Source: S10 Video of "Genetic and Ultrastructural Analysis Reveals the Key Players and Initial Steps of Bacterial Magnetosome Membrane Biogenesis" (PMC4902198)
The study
The authors use mutants, cryo-electron tomography and inducible gene expression in the bacterium Magnetospirillum gryphiswaldense to study how the membrane of magnetosomes (intracellular compartments holding magnetic crystals) is formed.

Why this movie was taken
Tomograms give only snapshots, so the authors filmed living cells. The strain lacks its own mamB gene and carries mamB-egfp under a lac promoter, switched on by IPTG. MamB is a magnetosome membrane protein; the signal is MamB-EGFP. Cells were induced with 2 mM IPTG, then placed on a sealed agarose pad with growth medium and 3 mM IPTG, under low oxygen at 30°C. Single panel, fluorescence channel only (grey on black), a detail cropped from a larger field (S9 Video). Widefield microscope, one frame every 15 min for 24 h; time 0 is about 15 min after induction. No clock or scale bar is visible in the supplied frames.

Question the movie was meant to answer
After induction, when does MamB-EGFP signal appear, where in the cells is it, and how do its brightness and distribution change over time?

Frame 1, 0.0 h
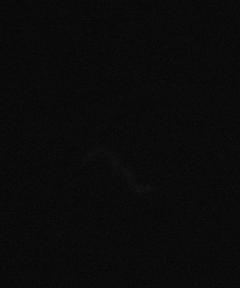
This is a living *Magnetospirillum gryphiswaldense* cell, a spiral bacterium that in the wild type builds magnetosomes: pockets of inner membrane, each holding a magnetite crystal, lined up along the cell by the actin-like filament MamK and its partner MamJ. MamB belongs to a family of metal transporters, and other work shows that it is also needed to form the magnetosome membrane itself. A cell lacking mamB has the other magnetosome genes but makes essentially no normal compartments. IPTG now relieves repression of mamB-egfp, so the missing protein is restored and can be followed as it enters the membrane and, if assembly restarts, gathers where magnetosomes form.

About 15 min after induction, the cell is barely above background, and only brightening reveals its S-shaped, helical body. The weak signal runs along most of the cell, with no convincing focus or midcell line; the small bright patches are at the level of compression noise. This could be the first MamB-EGFP, leaky expression before IPTG, or autofluorescence, and one frame cannot separate them. Little mature reporter is expected so early, because the protein must be made and the EGFP chromophore needs oxygen, scarce here, to mature. Any MamB-EGFP present is therefore sparse and not visibly concentrated at one site.

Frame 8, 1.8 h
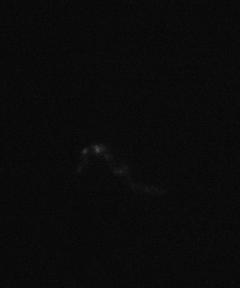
The cell is now making MamB-EGFP and gathering it into discrete clusters instead of spreading it evenly through its membrane. For the first half hour the faint, diffuse signal hardly changed, so much of it was probably autofluorescence or leaky expression. By 1.0 h, about 75 min after induction, foci stood out near one pole and around the adjacent bend. They then brightened, and by 1.5 h a patch had also appeared near midcell.

The other half stays much dimmer and mostly diffuse, so accumulation is uneven. Foci change in shape and spacing between frames, so they may be moving or merging, and no continuous chain has formed. Probably MamB is being captured by magnetosome proteins already present, such as its known partner MamM, into membrane-forming complexes. Widefield cannot tell protein patches from new vesicles, and aggregates of overproduced protein remain possible. The cell also lengthens slightly, so it is probably growing under these conditions.

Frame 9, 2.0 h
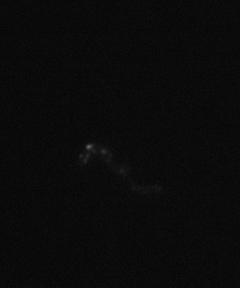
The cell is still concentrating MamB-EGFP in the same half, but the clusters there have rearranged within 15 minutes. The strongest focus is now compact and lies on the polar side of the bend, while the previously dominant cluster at the crest has been replaced by a weaker spot farther toward midcell. Several small spots now lie near the pole, some apparently on opposite sides of the cell, as expected if MamB sits in patches of the inner membrane.

The clusters are probably still mobile and not yet fixed in a chain: they may slide, merge or split while newly made MamB joins them. The whole cell has also shifted, though, and a helical cell rolling on its axis would bring different foci into focus, so individual clusters cannot be matched with confidence. The midcell patch persists, and the other half remains faint and diffuse. MamB accumulation is therefore still patchy, and whether these patches are vesicles remains unresolved.

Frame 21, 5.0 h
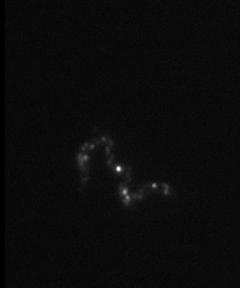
The cell is now assembling MamB-EGFP foci along its whole length, so the early bias toward one half was temporary. Foci reach the far bend and the opposite pole by 2.8 h, but they are dim: the first half still holds about 70% of the signal until about 4.2 h, and only at 4.5–5.0 h does its share fall to about 60%. Total signal rises roughly fivefold between 2.0 and 5.0 h, while the visible body lengthens far less, so synthesis and EGFP maturation are outpacing dilution by growth.

Foci appearing at many separate places fit membrane-forming complexes assembling at multiple sites, although clusters moving in from elsewhere could contribute. At 4.5 h the spots in the first half formed an almost evenly spaced row, perhaps organised by MamK and MamJ, but by 5.0 h it looks broader and less regular. A stable chain is therefore not established. A bright focus near the middle recurs from 4.2 h, but it resolves into several spots at 4.8 h before looking single again, which favours clustered vesicles or patches over one solid aggregate. The sharpened midcell kink could precede division, but no septum is visible without a cell-envelope marker.

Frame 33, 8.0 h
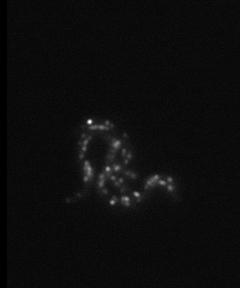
The cells are now filling with MamB-EGFP foci, and growth has probably passed through a division. From about 6.0 h the middle of the body broadened, and by 6.5 h two dotted strands ran side by side there; by 8.0 h they overlap in a tangle. Two daughters whose new poles slide past each other as they elongate would look like this, but one long cell buckling on the pad would too.

Foci have multiplied along nearly all of the body while the outermost tips stay dim, so MamB supply still outpaces dilution. In places they line both edges, as expected for sites at the inner membrane. A short, tight row at the outer bend at 8.0 h could be MamK-aligned vesicles, but it is new in this frame.

The very bright focus of 5.0 h had dimmed by 5.5 h and could not be followed afterwards, which weakens the idea of a stable aggregate, though it may have left focus. Clusters still rearrange between frames.

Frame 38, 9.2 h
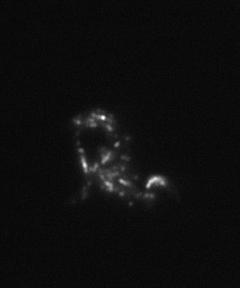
The cells are now beginning to draw scattered MamB-EGFP foci into short, continuous lines, the first sign of chain-like order that lasts. In the strand beside the open loop, a short streak is clear by 8.8 h and persists through 9.2 h. At the far bend, a cluster of separate spots gives way between 8.8 and 9.0 h to a bright curved line that follows the cell's curvature, while the adjoining tip dims. That suggests existing clusters were gathered together, rather than a sudden burst of new protein, although a row rolling into focus could add to the effect.

MamK and MamJ are probably aligning MamB-bearing vesicles, as they do in the wild type, but fluorescence alone cannot show that the lines are vesicles. Order remains local: the outer loop and the tangle still hold irregular foci, with only short streaks among them. The tight row noted at the outer bend at 8.0 h had broken up by 8.5 h, so it was not a stable chain. Whether these are separate daughters is still unresolved.

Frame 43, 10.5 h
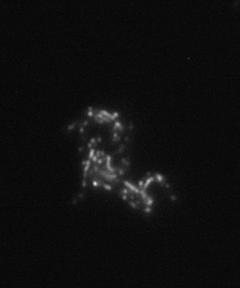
The cells keep gathering MamB-EGFP into lines, but the order is dynamic: lines break and re-form while a few persist. The curved line at the far bend did not last, correcting my earlier suggestion. By 9.5 h it had split into a short segment and separate foci, and by 10.0 h it was mostly a row of spots. By contrast, a short streak between the tangle and that bend persists throughout and reads as a longer, straight line at 10.5 h. The line beside the loop also recurs, though it fragments at times. Probably vesicles or MamB patches are repeatedly captured and repositioned on MamK filaments, although cell rolling could also break up or reveal lines.

The loop, continuous at 9.5 h, opens from 9.8 h: its end points outward while the neighbouring strand's tip lies inside it. This favours separated daughters sliding past each other, but without an envelope marker a fold remains possible. Total signal is still climbing, by about a quarter since 9.2 h, so new mature MamB-EGFP keeps being added while existing foci are rearranged.

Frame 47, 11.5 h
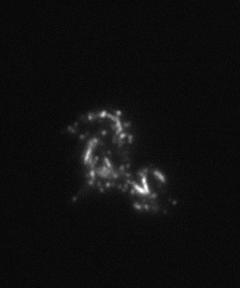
The cells are now stabilising some of their MamB-EGFP lines, most clearly at the far bend. The streak that lay between the tangle and this bend joins a second segment by 10.8 h to form a V that persists to 11.5 h, its arms becoming more compact and brighter. A separate short line beyond the bend, toward the tip, also lasts from 10.8 h, though it blurs around 11.2 h. The V could be one chain kinked where the helical body turns, or two chains in overlapping or adjoining cells.

Elsewhere the order is still reversible. The line beside the loop breaks into clusters, then returns as a single long streak at 11.5 h, when the loop's spots also read as a curved line. Probably MamK and MamJ hold some vesicles or MamB patches in place while still collecting others, although cell rolling could contribute. Many single foci remain outside the lines, so chain assembly is incomplete.

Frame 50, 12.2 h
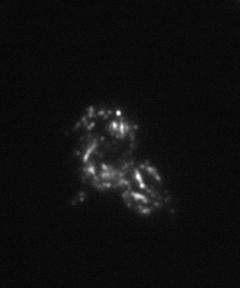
The cells are now holding several MamB-EGFP lines together as units while the lines themselves change position. The V at the far bend comes apart: its arms begin to separate at 11.8 h, are distinct by 12.0 h, and lie farther apart at 12.2 h with spots between them. Each stays a short, compact line, so the V was more likely two chains than one kinked chain, as I had allowed. They probably lie in neighbouring cells pushed apart by growth, though two chains moving within one cell would look similar. The line toward the tip and the one beside the loop also persist, the latter dimming briefly at 12.0 h.

The loop remains less settled. Its curved line becomes a compact bar at 11.8 h, then two short, side-by-side rows at 12.0 h and mostly bright clusters at 12.2 h. The streak in the tangle is also lost after 11.8 h. Probably some MamB-bearing vesicles or patches are firmly held by the MamK scaffold while others remain mobile, although rolling or focus changes could exaggerate the rearrangements.

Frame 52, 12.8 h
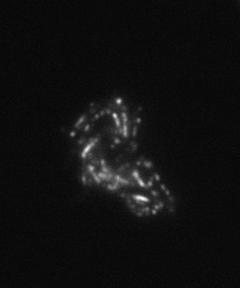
The cells are now extending order into the loop, the region that had stayed least settled. Its two bright clusters become short side-by-side bars at 12.5 h and longer, partly beaded lines at 12.8 h, with a fainter third row alongside and an arc of single foci continuing round the bend. Vesicles or MamB patches are probably being spread along MamK filaments, although cells rolling into better focus could also make clusters read as lines. Several parallel rows fit daughter cells packed side by side better than one folded cell, but two chains in one cell remain possible.

The line beside the loop and the two former V arms persist, one arm compact and bright, the other gaining a hooked end. The line toward the tip, which I had called persistent, breaks into separate spots by 12.8 h, so capture there was reversible. The outlying foci beyond the tangle move closer and then can no longer be distinguished, probably because that pole shifted with the growing group.

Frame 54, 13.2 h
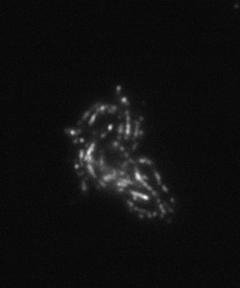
The cells are now extending chain-like order at the far bend, where a former V arm changes from a short hooked line into a long beaded row. It straightens by 13.0 h, and by 13.2 h a string of foci continues from it toward the tip. MamK is probably lining up more MamB-bearing vesicles or patches beyond the existing line, although a cell rolling into focus could reveal a row already there. The neighbouring compact bar looks beaded at 13.0 h but stays together, so it remains the most durable line.

Order in the loop is again partly reversible: the inner row joins the arc at 13.0 h, then shrinks to a faint patch by 13.2 h, while the adjacent row persists. The line beside the loop becomes a broad cluster, then a line meeting a second segment, so its continuity is uncertain. A new focus beyond the loop suggests a pole pushing outward. These shifts probably reflect growing cells sliding past one another as well as chain remodelling.

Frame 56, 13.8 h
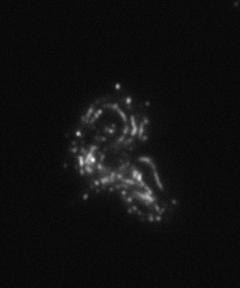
The cells are now forming their longest smooth MamB-EGFP lines so far. Along the outer edge of the far bend, foci that are still separate at 13.5 h give way by 13.8 h to one even line that follows the cell's curve. The loop changes in the same way, its scattered spots giving way to a thin inner arc beside the persistent short rows. Because the lines appear within 15 minutes without a burst of brightness, MamK is probably gathering existing vesicles or MamB patches, although a cell rolling into focus could reveal a chain already assembled.

Other chains loosen. The former V arm is continuous at 13.5 h, but one end breaks into bright clumps by 13.8 h. The neighbouring bar, which I called the most durable, dims and then broadens until it meets that arm, so even it is not fixed. The line beside the loop collapses into an irregular cluster. Crossing or sliding cells could explain some of this.

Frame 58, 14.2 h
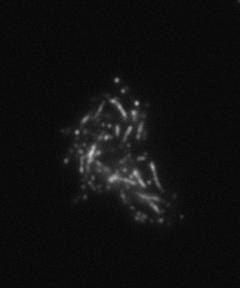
The cells now carry MamB-EGFP mainly in several short, nearly straight chains, as the long smooth lines of 13.8 h prove temporary. At the far bend, the hooked end of the outer line dims by 14.0 h and by 14.2 h is a separate fragment, while the straight part persists. The inner arc of the loop likewise leaves one bright segment, with short bars nearby.

Elsewhere, order returns. The irregular cluster beside the loop is diffuse at 14.0 h and a compact streak at 14.2 h. The clumps at the end of the former V arm become one bright focus with a tail, then a short line, and the broad patch toward the tip resolves into two diverging lines.

MamK probably keeps regrouping existing vesicles or MamB patches. Long lines could be splitting where cells bend or divide, since magnetosome chains are known to be severed at division, but no septum can be seen. Rolling could also take the curved parts out of focus. Many foci remain unaligned.

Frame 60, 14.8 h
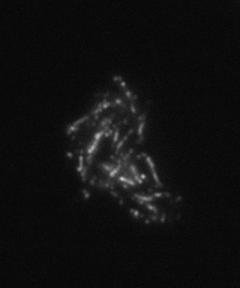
The cells now keep a few chains steady while regrouping others, with foci joining into beaded rows around the loop. The straight outer line at the far bend lasts throughout, and the short bars inside the loop largely persist. In contrast, the loop's bright segment extends into an arc by 14.5 h, then becomes separate clumps by 14.8 h. Near its end, a very bright focus at 14.5 h is gone by 14.8 h, when the adjacent line ends in a cluster, so it may have been captured there.

At the outward-pushing pole, scattered foci now form a string, probably MamB-bearing vesicles or patches being aligned on MamK. The line beside the loop blurs at 14.5 h, then returns longer and beaded. Because neighbouring chains stay sharp, that cell probably shifted in depth, so some earlier "losses" of this line may have been focus changes. Toward the tip, one of the diverging lines partly breaks into spots, so order there remains reversible.

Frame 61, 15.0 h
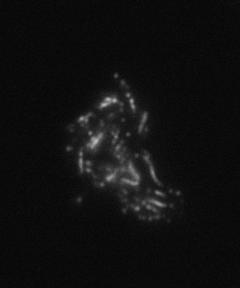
The cells keep redistributing MamB-EGFP among chains, and two neighbouring chains at the far bend now meet. At 14.8 h the former V arm and the bar beside it end close together, with a bright focus next to the gap. By 15.0 h their ends join in a sharp corner and the focus is gone, so it may have been captured there, although it could also have left focus. A corner this sharp looks more like chains crossing in adjacent cells than one continuous chain. The straight outer line nearby persists with only a slight curve.

Toward the tip, a long line gives way to short, nearly parallel rows, as expected if daughter cells lie side by side. The loop's arc condenses into two bright clusters with a gap between them, while the short bars inside, which I called largely persistent, break into faint foci. MamK is probably regrouping vesicles or MamB patches, but cells shifting in depth could contribute. Total signal changes by only about 1% in this step, so the rearrangement is redistribution; over the longer run it has stopped rising and lies about a tenth below its maximum at 13.5 h, so net gain of mature MamB-EGFP has ended.

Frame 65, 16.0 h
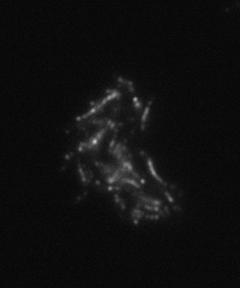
The cells are now joining separate MamB-EGFP clusters into a long chain around the loop, over about an hour. The upper of the two bright clusters stretches into a streak by 15.2 h and a curved line by 15.5 h. Spots lie in the gap to the second cluster at 15.8 h, and by 16.0 h one straight, beaded line spans it. These gradual steps favour MamK linking existing vesicles or MamB patches over a finished chain simply rolling into view, although the final straightening probably also involves the cell moving.

At the far bend, the sharp corner opens by 15.2 h and stays open, so those were more likely two touching or crossing chains than one. One arm then breaks down into a blurred clump, while the other persists. The outer line also lasts, and from 15.2 h a short segment lies beyond its end, perhaps an extension or a neighbouring cell's chain.

The tangle and parallel rows look hazier, probably because growing cells overlap in depth. Total signal falls by about another tenth during this hour, so chains are being joined while the visible pool of MamB-EGFP shrinks.

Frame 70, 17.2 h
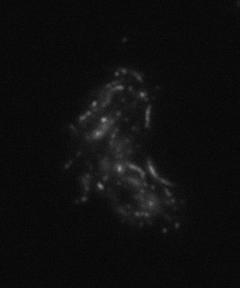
The cells are now keeping a few short MamB-EGFP chains while the long chain around the loop comes apart. That chain is still continuous at 16.2 h, but by 16.5 h a gap has opened near its middle and lasts. The halves then break into short lines and spots by 17.2 h. A cell dividing between the halves could split its chain this way, but bending, or MamK releasing vesicles or MamB patches, is also possible.

The short bar on the opposite side of the loop persists throughout. At the far bend, the outer line also lasts and gains a thin tail that passes beside the segment beyond it, so that segment more likely belongs to a neighbouring cell. Inside it, a second line appears by 16.2 h and sharpens by 16.8 h, then gives way to a differently oriented arc at 17.2 h, probably as a cell turned.

Outlying foci now lie farther beyond the loop and tip, while the centre is hazy, as expected of growing, overlapping cells. Signal summed over the whole group falls by about 13% and now stands about 30% below its 13.5 h maximum. Growth dilutes a protein without changing its total, so dilution alone cannot explain this; bleaching, protein turnover or cells leaving the focal plane must contribute.

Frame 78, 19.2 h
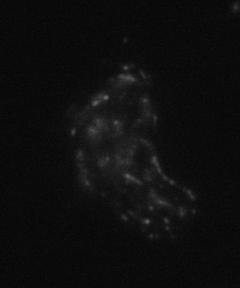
The cells now keep only their sturdiest MamB-EGFP chains as the whole group grows dimmer and spreads. The outer line at the far bend lasts for the full two hours and lengthens toward the tip, reading as a long curve by 19.0 h. By 19.2 h it is thinner and beaded, with a separate segment beyond a gap and a faint arc near its inner end. MamK could be adding vesicles or MamB patches at its ends, but neighbouring chains lined up end to end would look alike. A short bar inside it also persists from 17.5 h.

Other chains loosen. The bar across the loop, durable until now, is in pieces by 17.8 h and hazy by 19.0 h. The line beside the loop tightens at 17.5 h, holds until 18.8 h, then becomes diffuse patches by 19.0 h, through dispersal or loss of focus.

The brightest sites fade by about a third while the summed signal falls by only about 15%, so light is shifting from sharp foci into haze as well as being lost. Growth spreading MamB-EGFP over more cells and cells stacking in depth would dim and blur the foci; the drop in the total also needs bleaching, protein turnover or loss from the focal plane, without enough new mature EGFP to compensate.

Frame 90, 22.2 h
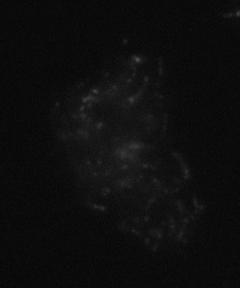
The cells are now sharing out and losing their MamB-EGFP chains as the group keeps spreading and dims markedly. The outer line at the far bend is beaded by 19.5 h and parts near its middle by 20.0 h. One half then moves outward and is still a short, faint line at 22.2 h, while the other curls into an arc by 21.2 h and dissolves into haze. The line was therefore probably two chains aligned end to end, or one chain shared between separating daughters, rather than the single lengthening chain I had favoured. The short bar inside it is lost after 20.2 h.

Around the loop a beaded row still lasts, so some MamK-based order probably remains. Growth would thin foci out per cell, but the surviving foci are themselves dimmer: the brightest sites lose about 40%, while the summed signal falls by only about 16% and the haze widens. That points to smaller or less loaded sites and to cells stacking out of focus, with bleaching or turnover accounting for the smaller true loss; this channel cannot separate these.

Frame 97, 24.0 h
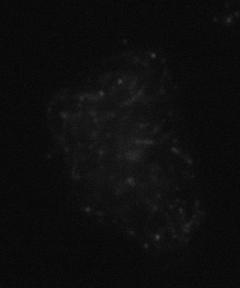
The cells end the day still holding a few MamB-EGFP chains, though each is faint. Along one edge of the group, an irregular, curved row tightens by 22.5 h into a short line with a bright focus at one end. The line resolves into separate clumps at 22.8 and 23.2 h but is line-like again by 23.5 h, and its end focus remains to 24.0 h while the rest fades. A neighbouring arc also persists, losing its bright end focus and becoming thin and more even by 24.0 h. MamK probably still holds these vesicles or MamB patches roughly in line, so loss of brightness need not mean loss of order. A short line in the hazy centre sharpens by 24.0 h, which shows that dimming is not simply uniform defocus.

Elsewhere, another short line resolves into two spots by 23.0 h and is mainly one focus at the end. The summed signal has fallen to roughly half its 13.5 h maximum. Growth can thin the MamB-EGFP at each site, but the lost total needs bleaching, turnover or cells out of focus, not offset by newly matured EGFP. Overall, foci came first, lines appeared hours later and kept rearranging; proving that they are magnetosome membranes needs tomography.

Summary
MamB is a magnetosome membrane protein needed to build the compartment as well as to transport iron (PMC7170241). In wild-type cells, MamK and MamJ line the compartments up in a chain. Here, IPTG restores MamB, as MamB-EGFP, to a cell that lacks it. At 0.0 h the spiral cell carries only a faint, diffuse signal. Foci stand out by 1.0 h, first in one half of the cell, and dot both halves by 4.0 h while the cell elongates. From 6.0 h strands run side by side, and the group keeps growing, probably through division, although no envelope marker shows septa. Short lines that last over several frames appear around 9 h and are numerous by 12–16 h, but they repeatedly break, join and move. MamK probably captures and regroups MamB-bearing vesicles or patches, though rolling and overlapping cells exaggerate some changes. Total signal climbs until 13.5 h, then falls to about half by 24.0 h as the group spreads into haze, leaving faint lines and scattered foci.

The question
The movie answers this for timing, broad distribution and total brightness. The 0.0 h signal is no stronger than that of one cell in the wider field that never brightens, so much of it may be autofluorescence. Foci are distinct by 1.0 h, about 75 min after induction. They begin near one pole and its bend, reach midcell by 1.5 h and the far bend and pole by 2.8 h, and the two halves even out only around 4.5–5.0 h. Lines appear around 9 h (9.2 h frame) and are widespread at 13.2 and 15.0 h. Total signal rises steadily while foci rearrange, by nearly 80% between 9.2 and 13.5 h alone, then declines from 13.5 h. The brightest sites fade faster than the total. The movie does not show whether foci are vesicles, where individual cells end, or how much MamB each contains. The wider field (S9 Video) shows foci before lines in neighbouring cells too.

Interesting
1. MamB-EGFP accumulates first in one half of this cell, which holds about 75% of the signal at 2.0 h and about 70% until 4.2 h. In 13 other cells of the wider field at 2.0 h, the brighter half holds 51–70%, so this cell is unusually lopsided and a general polar rule is not supported. Capture sites or partners may be uneven in some cells. Test: score many cells of known pole age, with MamM labelled too.

2. Lines lag foci by about eight hours and remain changeable. Alignment may need enough vesicles to have formed. In the related AMB-1, wild-type magnetosomes stay static for many minutes while those without MamK diffuse (PMC5550748), so the mobile foci here may not yet be anchored. In this species whole chains also move from the new pole to midcell in about an hour (PMC5059902). The lag is clear here; the mechanism is uncertain because cells roll and overlap. Test: image MamK and MamB together with an envelope marker in confined cells, compare mamK and mamJ deletions, and run cryo-tomography at matched times.

3. Signal is lost after 13.5 h despite continued IPTG, while some lines remain. Dilution by growth cannot lower a total. In the wider field, three other spreading groups lose about a third to a half after 13.5 h, but some compact ones under the same exposures lose only about a tenth, so bleaching alone is unlikely. Some isolated cells also fade, from earlier peaks. Cells stacking out of focus, protein turnover, falling synthesis or poor EGFP maturation in low oxygen could contribute. Test: use unilluminated controls, z-stacks, immunoblots and an oxygen-independent tag.

